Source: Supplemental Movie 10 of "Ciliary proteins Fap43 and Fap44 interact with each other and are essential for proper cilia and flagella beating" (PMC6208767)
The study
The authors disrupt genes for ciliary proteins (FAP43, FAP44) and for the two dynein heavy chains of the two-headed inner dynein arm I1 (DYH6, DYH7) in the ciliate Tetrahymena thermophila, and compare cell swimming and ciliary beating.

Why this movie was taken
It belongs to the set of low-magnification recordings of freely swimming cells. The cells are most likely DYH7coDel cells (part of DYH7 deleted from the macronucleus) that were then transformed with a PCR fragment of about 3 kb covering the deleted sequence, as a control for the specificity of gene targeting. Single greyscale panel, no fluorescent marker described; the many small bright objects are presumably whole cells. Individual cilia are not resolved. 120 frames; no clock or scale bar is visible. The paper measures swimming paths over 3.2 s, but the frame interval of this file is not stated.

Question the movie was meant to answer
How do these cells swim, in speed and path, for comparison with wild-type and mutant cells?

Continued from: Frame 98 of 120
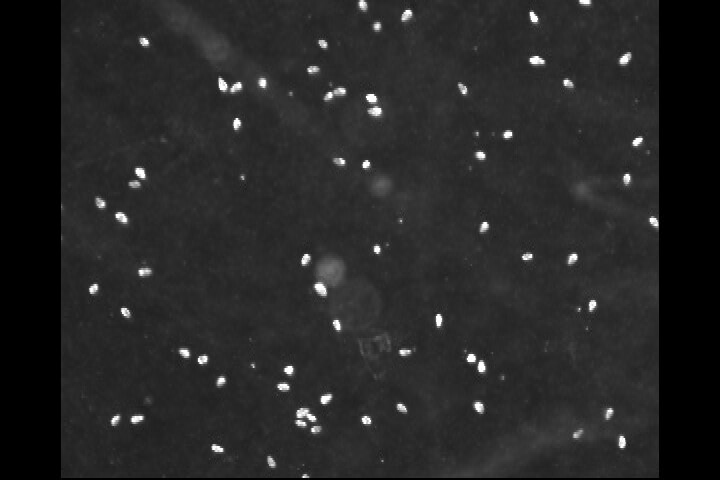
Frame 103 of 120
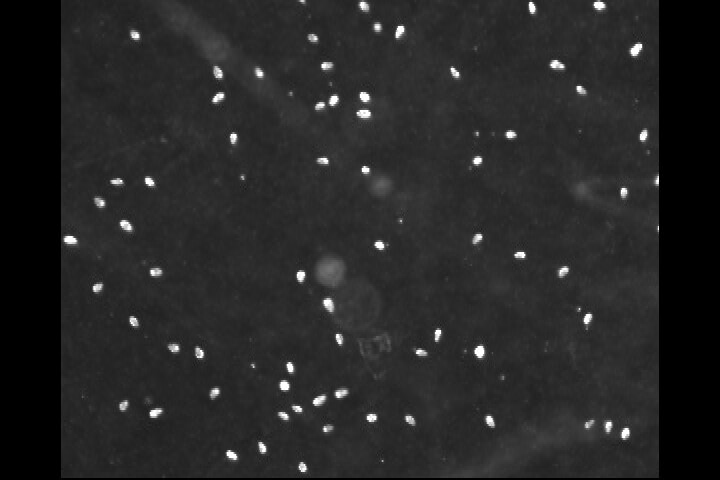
Most cells keep beating forward, and the lower-centre crowd disperses as independent swimmers would. Its overlapping members separate within about three frames into a loose oblique row, two continuing toward the upper left and one toward the upper right, while the cell below drifts right. None clearly backs up, so chance crossing remains the best explanation. At upper left, one neighbour swims up and the other down, and a close pair at left also separates in opposite directions.

Above centre, the fast leftward swimmer fares differently. It runs end-on into the cell it had caught, which swims on, while the fast cell loses most of its speed, rounds up and stalls. Because the two outlines stay distinguishable at the end of contact, this is a good candidate for a collision that triggered avoidance, though tipping in depth is possible.

Just below centre, the cell that had shrunk to a round outline lengthens into a horizontal oval with little travel, supporting the idea that it had tipped end-on.

Lower right of centre, two cells converge and become one compact, brighter outline, probably stacked in depth. The top-edge pair scarcely moves while a neighbour swims down past it, again setting those two apart from the motile majority.

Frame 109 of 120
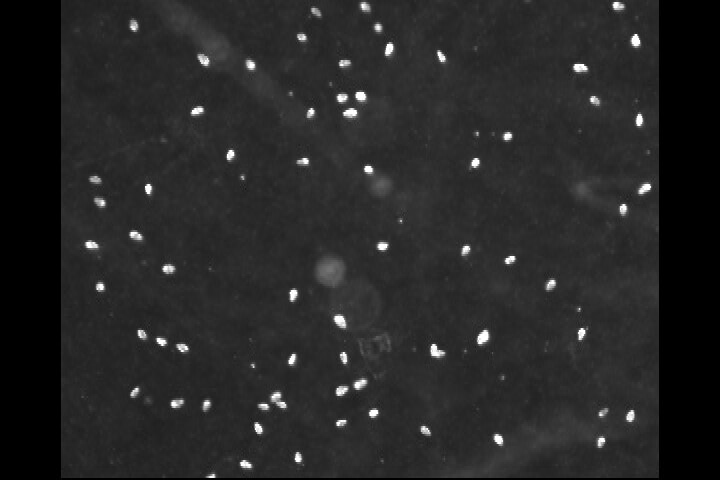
Most cells keep beating forward, and some neighbours now travel in step. In the lower centre, two cells, one ahead of the other, each cover about one and a half body lengths toward the upper right with their spacing almost unchanged. Similar thrust and path angle would explain this, without any physical link.

Above centre, the once-fast swimmer that stalled after running into a cell drifts back to the right by less than a body length, still rounded, while the cell it met continues away. Losing its speed and turning back after contact fits an avoiding reaction.

The bright outline at lower right of centre does not come apart: it drifts up about a body length and lengthens into one oblique oval. If it holds two cells, they now share a heading, so a quick crossing in depth looks less likely; lasting attachment, or one large cell remaining after the other left the focal depth, is possible.

Just left of it, two cells converge at nearly right angles and join into an L, with no reversal yet. At lower right, a row of three disperses in separate directions.

Just below centre, one cell still changes outline without travelling. The top-edge pair remains stationary.

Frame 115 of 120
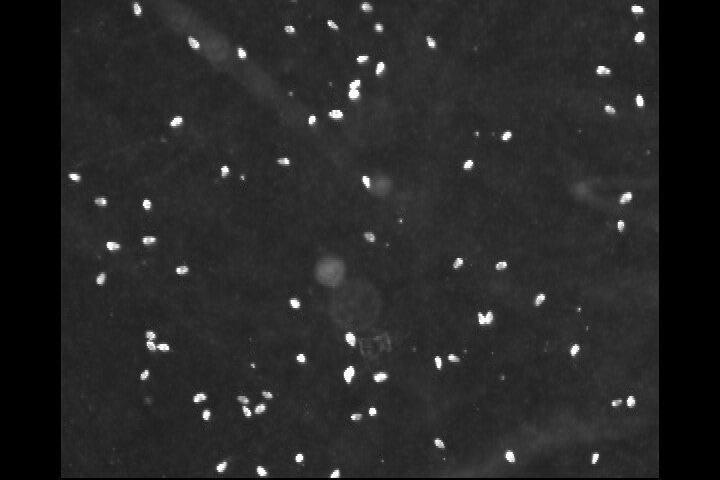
The cells keep beating forward, and the bright outline at lower right of centre now resolves into two. After drifting up just over a body length, it opens into a V, ruling out one large cell. The two share a heading and stay in contact, so loose attachment or parallel swimming is likelier than a quick crossing; mating or late division cannot be excluded.

The L-shaped pair beside it separates within about three frames without clear backing up. In the lower centre, the cells swimming in step diverge: the front one continues right, while the rear one turns upward and merges with an oncoming cell. This confirms that they were not linked.

Near the top centre, two cells meet, and their joined outline swings upright; they may be passing or turning after contact.

Just below centre, the cell that had been turning in place now advances about a body length and dims, probably swimming partly in depth. Its earlier lack of progress was therefore not paralysis. The top-edge pair remains stationary.

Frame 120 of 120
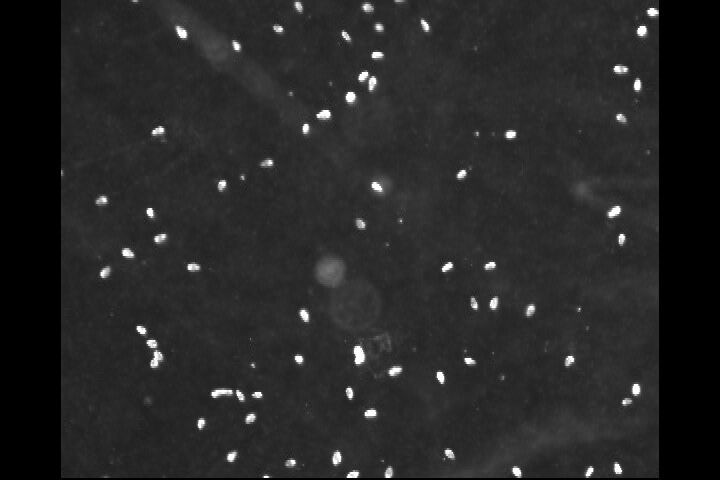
Most cells keep beating forward to the end, and the bright pair at lower right of centre finally comes apart. Its members stay nearly upright as they move up about a body length, diverging slightly until a clear gap opens between them. Loose side-by-side swimming therefore fits better than the mating, division or lasting attachment left open before.

The pair near top centre also parts, one cell up and one down. In the lower centre, one merged cell leaves downward while its partner moves up and overlaps a cell coming down. At lower left, two cells meet end to end, outcome unseen. The dimmer cell just below centre advances another body length, confirming it is motile, while the top-edge pair stays put.

Over the movie, most cells swim steadily at similar speeds with a slow minority, and about a dozen isolated cells stop, slip back and turn. That shows working cilia that can probably also reverse, but judging whether I1 is restored needs calibrated speeds and comparison with wild-type and DYH7-deleted cells.

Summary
Each Tetrahymena swims by beating hundreds of cilia. In each cilium, outer dynein arms supply much of the power, while inner arms, including I1, shape the bend. Times are frame numbers, because no clock is visible. From frame 1 to 9, a typical cell advanced one and a half body lengths along its long axis, and neighbours took different directions, so their own cilia drove them, not flow. Most cells kept this gait to frame 120 on straight or gently curved paths, but about a dozen isolated cells stopped, slipped back and left on a new heading (for example frames 9–19, 24–37, 56–63 and 75–87). This fits the avoiding reaction of ciliates. Contacts were usually brief: the first cluster dispersed by frame 9, and neighbours passed without merging around frame 92. A few were followed by a stall and a turn (frames 9–24, 37–56 and 98–109). One left-edge doublet stayed joined from about frame 37 to 75, then separated by frame 81. The two cells at the top edge stay there throughout; one is almost fixed, while the other turns and slides partly out of the field before returning. An upper-left cell that long turned in place swam off around frames 87–92.

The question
The movie answers this partly. Across 116 cell tracks of at least 20 frames, the median speed is about 0.21 body length per frame; the middle half lie between 0.18 and 0.24, the fastest reaches 0.32, and about a tenth move at 0.1 or less. Most paths are nearly straight, broken by occasional sharp turns. Tracks weave sideways by about a tenth of a body length, roughly every 10–14 frames; the rhythm is weak but could be helical swimming, whose handedness is not resolved. Three companion recordings, whose strains are not identified here, give about 0.10 (looping tracks), 0.23 (similar stop-and-turn events) and 0.31 (mostly straight tracks) body length per frame, a fair comparison only if their frame intervals are equal. In other work wild-type cells swam about 1.2 mm in 3 s [PMC9776847], but without a frame interval or scale I cannot place these cells against that. The movie shows working cilia but cannot show whether I1 was restored; even the strain is inferred.

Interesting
1. Isolated cells back up and turn. At frames 60–63 one slides back almost half a body length with its axis unchanged, then pivots. In Paramecium an avoiding reaction is a stop, a backward swim and a three-dimensional turn, and it can be spontaneous [PMC10206458]. I am fairly confident of the behaviour here, less of its trigger; tipping at a chamber surface could mimic some cases. Whether I1 is needed for such reversals would be a sharp test: count turns in wild-type, DYH7-deleted and rescued cells, with and without a depolarizing stimulus.

2. Most close encounters cause no visible avoidance, yet a few do seem to (frames 9–24, 37–56, 98–109). In Paramecium only about 10% of contacts with pillars trigger it, and fewer than 5% of collisions between cells [PMC10206458], so a low rate need not mean a defect. Some cells also pass at different depths. Recording in a shallower chamber with controlled frontal touch, alongside wild type, would separate these.

3. Neighbours swim at different speeds. One cell overtakes another while both lie lengthwise (frames 69–87). Unequal gene copy number after macronuclear transformation could contribute, as could cell age or path angle. I am fairly sure of the difference, unsure of the cause. Three-dimensional tracking of clonal lines, followed by DYH7 copy-number measurement, would test it.

